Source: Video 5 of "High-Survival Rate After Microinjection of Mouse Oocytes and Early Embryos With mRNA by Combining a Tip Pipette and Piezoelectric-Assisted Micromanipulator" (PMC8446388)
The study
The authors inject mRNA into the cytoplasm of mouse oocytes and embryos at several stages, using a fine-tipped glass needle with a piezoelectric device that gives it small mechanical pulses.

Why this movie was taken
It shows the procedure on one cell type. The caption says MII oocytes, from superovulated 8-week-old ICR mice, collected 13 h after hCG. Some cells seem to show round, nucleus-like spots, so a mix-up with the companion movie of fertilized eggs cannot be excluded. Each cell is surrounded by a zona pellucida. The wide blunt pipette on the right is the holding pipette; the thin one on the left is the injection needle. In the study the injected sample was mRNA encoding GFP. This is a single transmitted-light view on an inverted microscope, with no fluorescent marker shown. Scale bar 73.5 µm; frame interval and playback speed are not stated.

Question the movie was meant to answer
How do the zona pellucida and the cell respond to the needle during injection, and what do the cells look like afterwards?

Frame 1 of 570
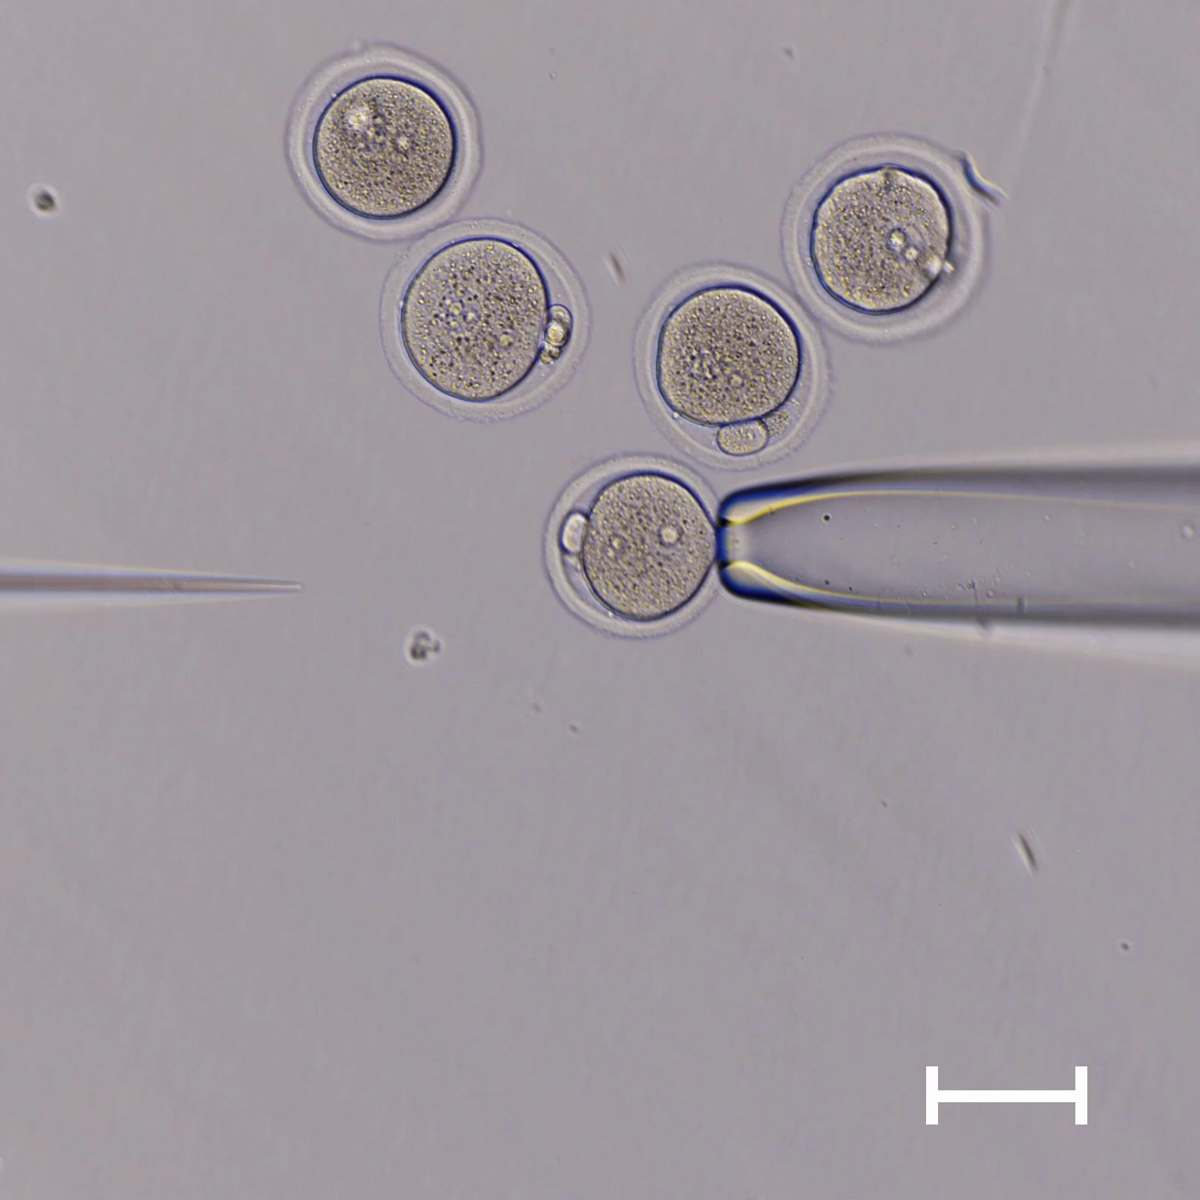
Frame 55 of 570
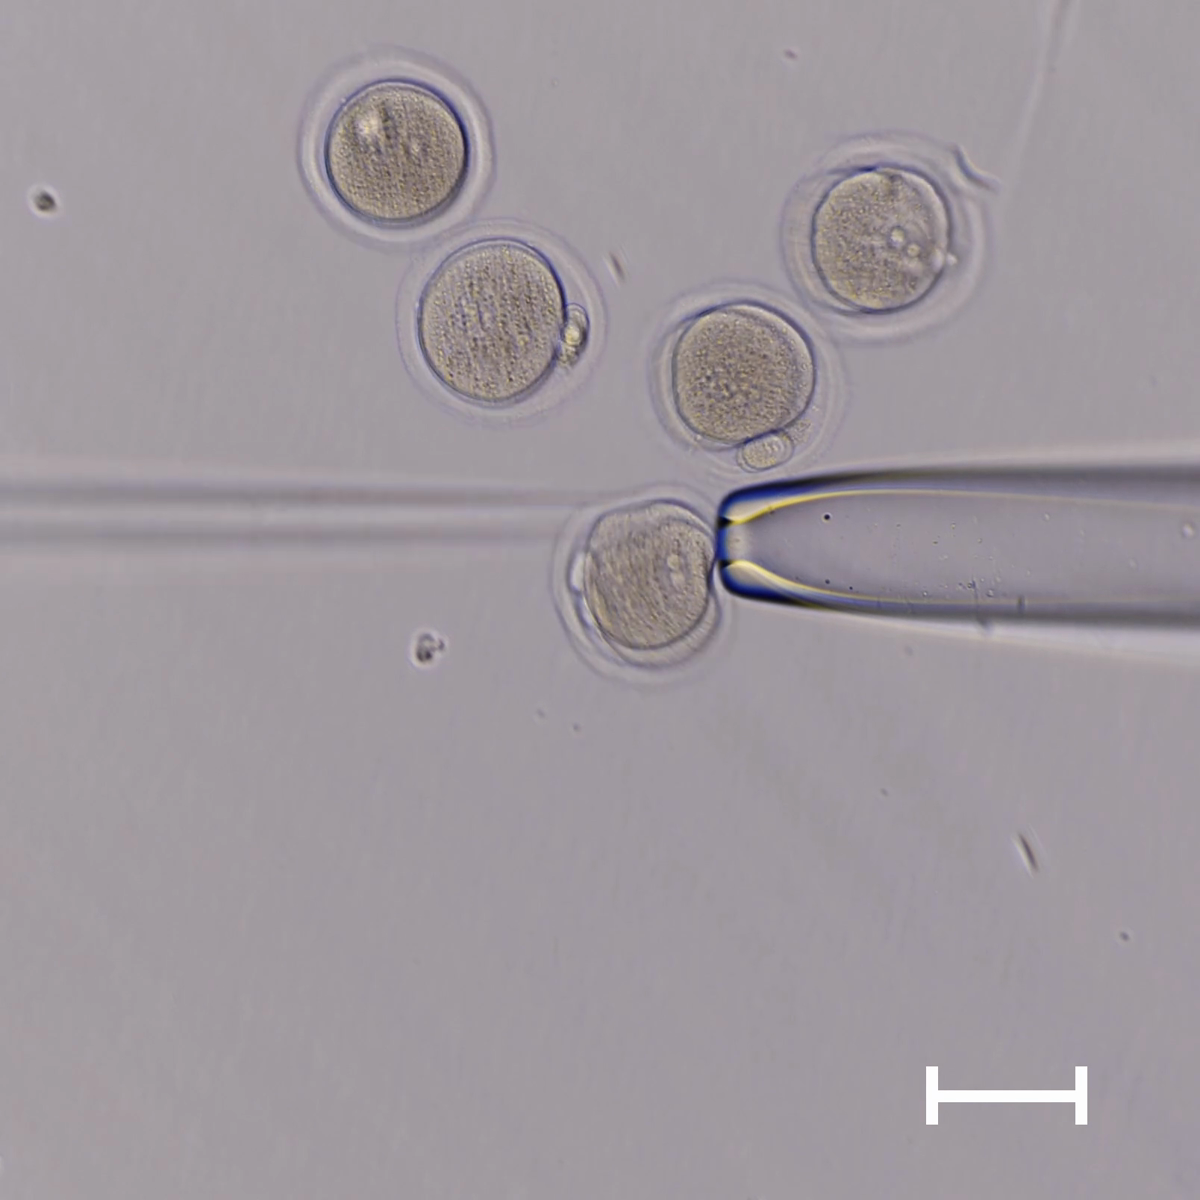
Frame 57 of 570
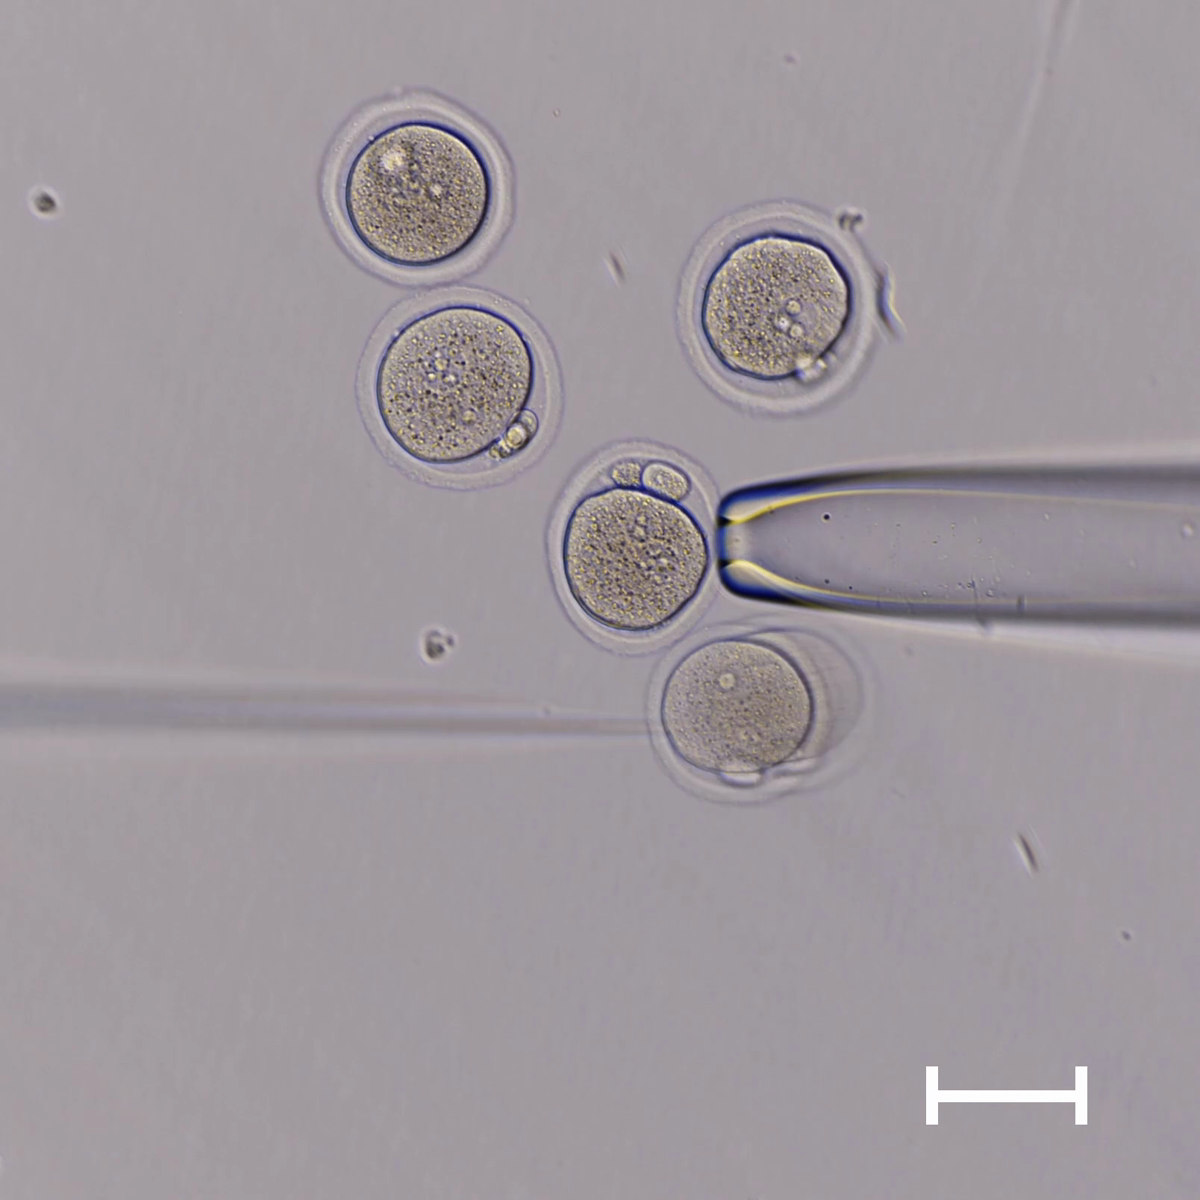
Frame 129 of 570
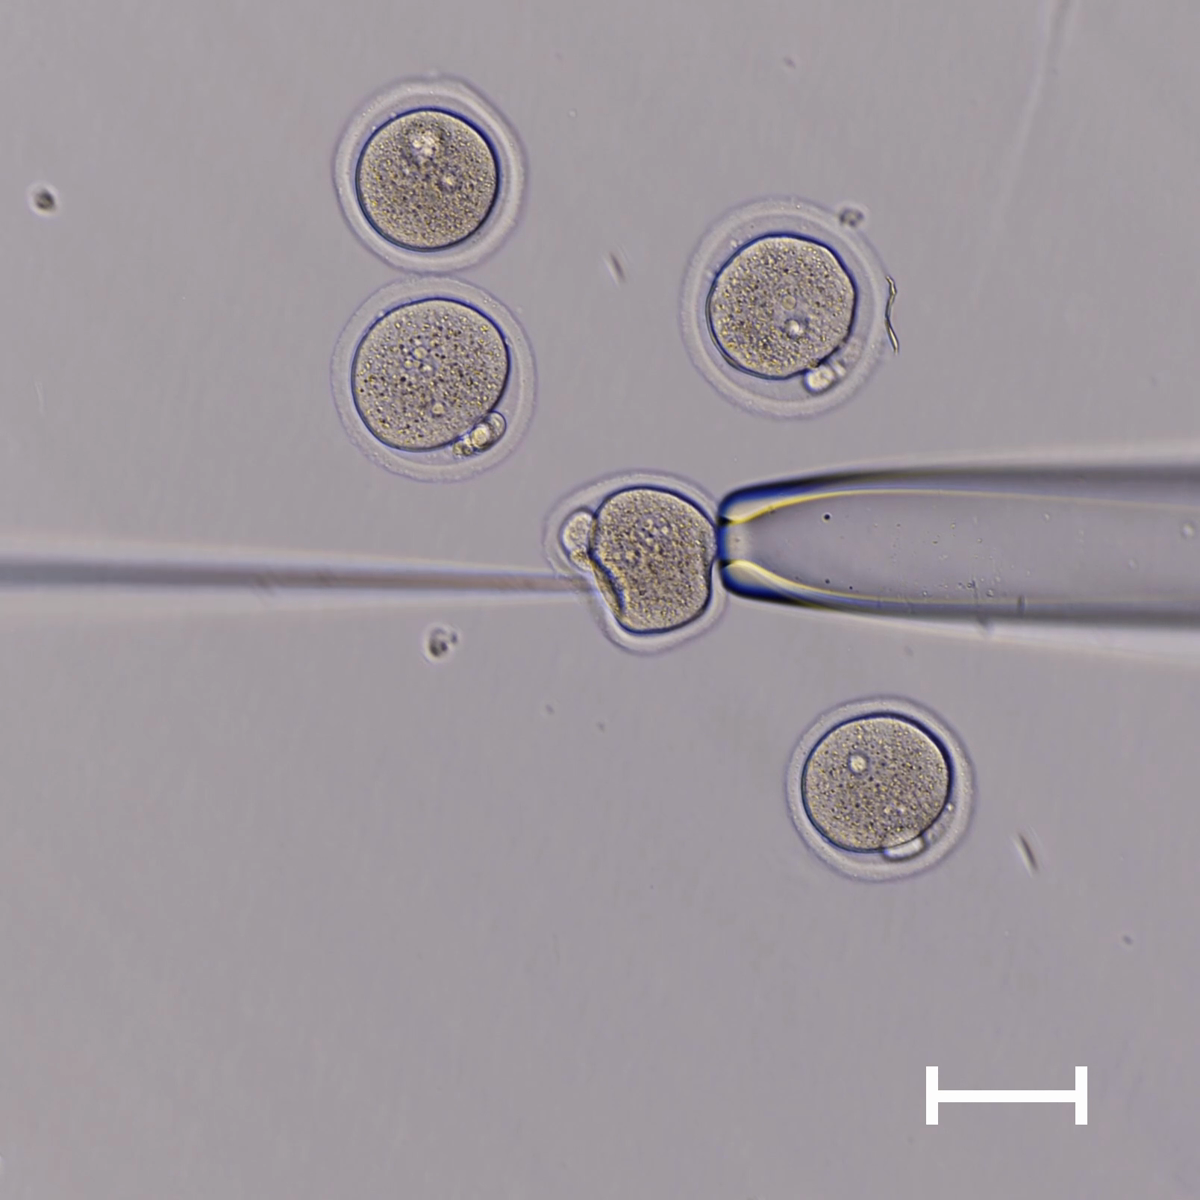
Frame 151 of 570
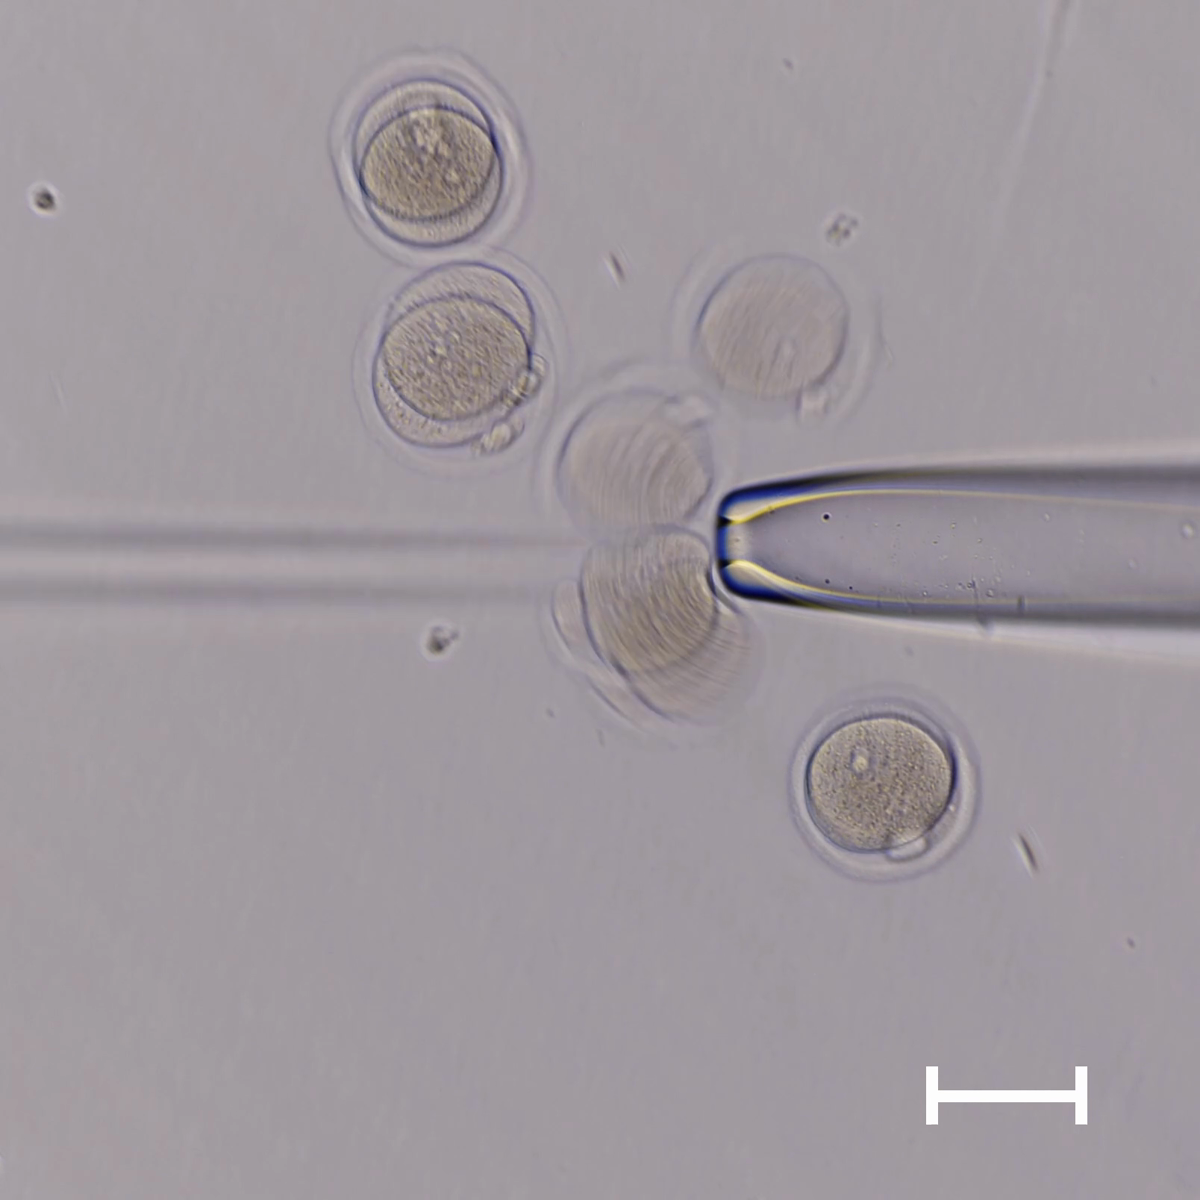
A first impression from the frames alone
The cells look like pronuclear-stage fertilized eggs, not the captioned MII oocytes. Seen: clusters of round clear bodies, clearest in the fifth egg, and a smooth body beside a granular one in the perivitelline space of the second and fourth eggs. Established: MII oocytes have no nuclear envelope, while zygotes carry nucleolus precursor bodies in pronuclei and extrude a second polar body. Notes record that companion files also seem shifted by one stage. Inference: the videos were probably mislabelled, which changes what the response shows about membrane and cortex, because fertilization remodels both. Vacuoles and a fragmented first polar body remain possible.

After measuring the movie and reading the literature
Movie labelled unfertilized eggs likely shows fertilized eggs
A teaching video captioned as unfertilized mouse eggs very likely shows fertilized ones: all five eggs hold nucleus-like round bodies, two clearly have paired polar bodies, and the next two videos in the set are each one stage later than their captions say.

Two things are missing: no DNA stain exists, and a test for a granule-free nuclear zone gave no support. That test also missed the nucleus in GV oocytes, so it says nothing either way. The pronuclei are therefore inferred.

An unfertilized MII mouse egg has no nucleus and normally one polar body. A fertilized egg some hours later has two pronuclei holding round nucleolus precursor bodies, and a second polar body (established). Video 5 is captioned MII.

Five of five eggs contain discrete clear bodies: 2-4 strong peaks in each of ten views, against fewer than 0.1 in matched random textures. The largest measure up to 6.5 um. They are there before injection in eggs 1, 2, 3 and 5. In eggs 1 and 5 they lie in two separate groups. PMC6101414 describes such bodies disassembling during oocyte maturation, then re-forming as many small ones in pronuclei and fusing to one. A smooth and a granular body lie side by side under the zona in two of five eggs; the other three are not decisive. The early bright patch in the fifth egg is probably an overlying polar body.

The strongest evidence lies in the other files. Videos 3 and 4 fit their captions. Video 6, captioned fertilized eggs, shows 2-cell embryos. Video 7, captioned 2-cell, shows 4-cell embryos. Video 8, captioned 4-cell, is Video 7 again, 600 of 600 frames identical. A one-stage slip starting at Video 5 predicts zygotes in Video 5 and no MII movie. In Figure 5 about 22 of 24 MII oocytes show no inner body, while zygotes are coarse and several show spots; this is by eye, at print resolution, in other optics.

Vacuolated MII oocytes remain possible, since about two of 24 in Figure 5 carry round bodies, and oocytes activated without sperm would look the same. Neither explains Videos 6 and 7. I put zygotes at about 92% and the slip at about 90%. Who made it, authors, journal or archive, is untested.

All five figures were viewed, and neither they nor the text mentions the mismatch; one search found no correction. The text calls MII membranes softer than zygotes', but the movie cited for MII very likely shows zygotes, so it should not be used for that comparison. The biology is textbook; what is new is a record correction.

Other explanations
1) True MII oocytes with vacuoles and a fragmented first polar body, about 5%. For: fragmentation is common (established) and fits egg 4; about 2 of 24 Figure 5 MII cells have bodies. Against: 5 of 5 eggs here, and it leaves Videos 6 and 7 unexplained. 2) Oocytes activated without sperm, about 2%. For: would have pronuclei and a second polar body; would look the same here. Against: needs 5 of 5 at a stated 13 h after hCG, and leaves the other files unexplained; cannot be tested directly in these images. 3) Texture or focus artefact, about 1%: opposed by the phase-randomised null and by persistence through movement. 4) The slip arose in the journal, archive or this decoder rather than with the authors: untested, publisher files not accessible; it concerns who slipped, not what the cells are.

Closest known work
PMC6101414 (opened in passages) is nearest for the biology: oocyte nucleolus precursor bodies disassemble during maturation; after fertilization many small ones form in pronuclei and fuse to one. Same: several small or one large round body per group. Different: it says nothing about injection or these files. PMC8446388 (source, opened): same files, captioned MII, mismatch not noted. PMC9337984, PMC8494380: listings only, not opened. Left as new: only the labelling mismatch of the deposited files.

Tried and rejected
Granule-free zone around bodies: came out negative, and negative in the GV control, so dropped. Blob filter on refocused frame 569: no peaks above 4 SD in three eggs. Using peak count to separate zygotes from GV: not usable, ranges touch at 2. Chance texture: rejected. Injection-made vacuoles: rejected for eggs 1, 2, 3 and 5. Early bright patch of egg 5 as pronucleus: dropped. Video 8 as an independent repeat: rejected, identical to Video 7. Numerical comparison with Figure 5 texture: not made, optics differ.

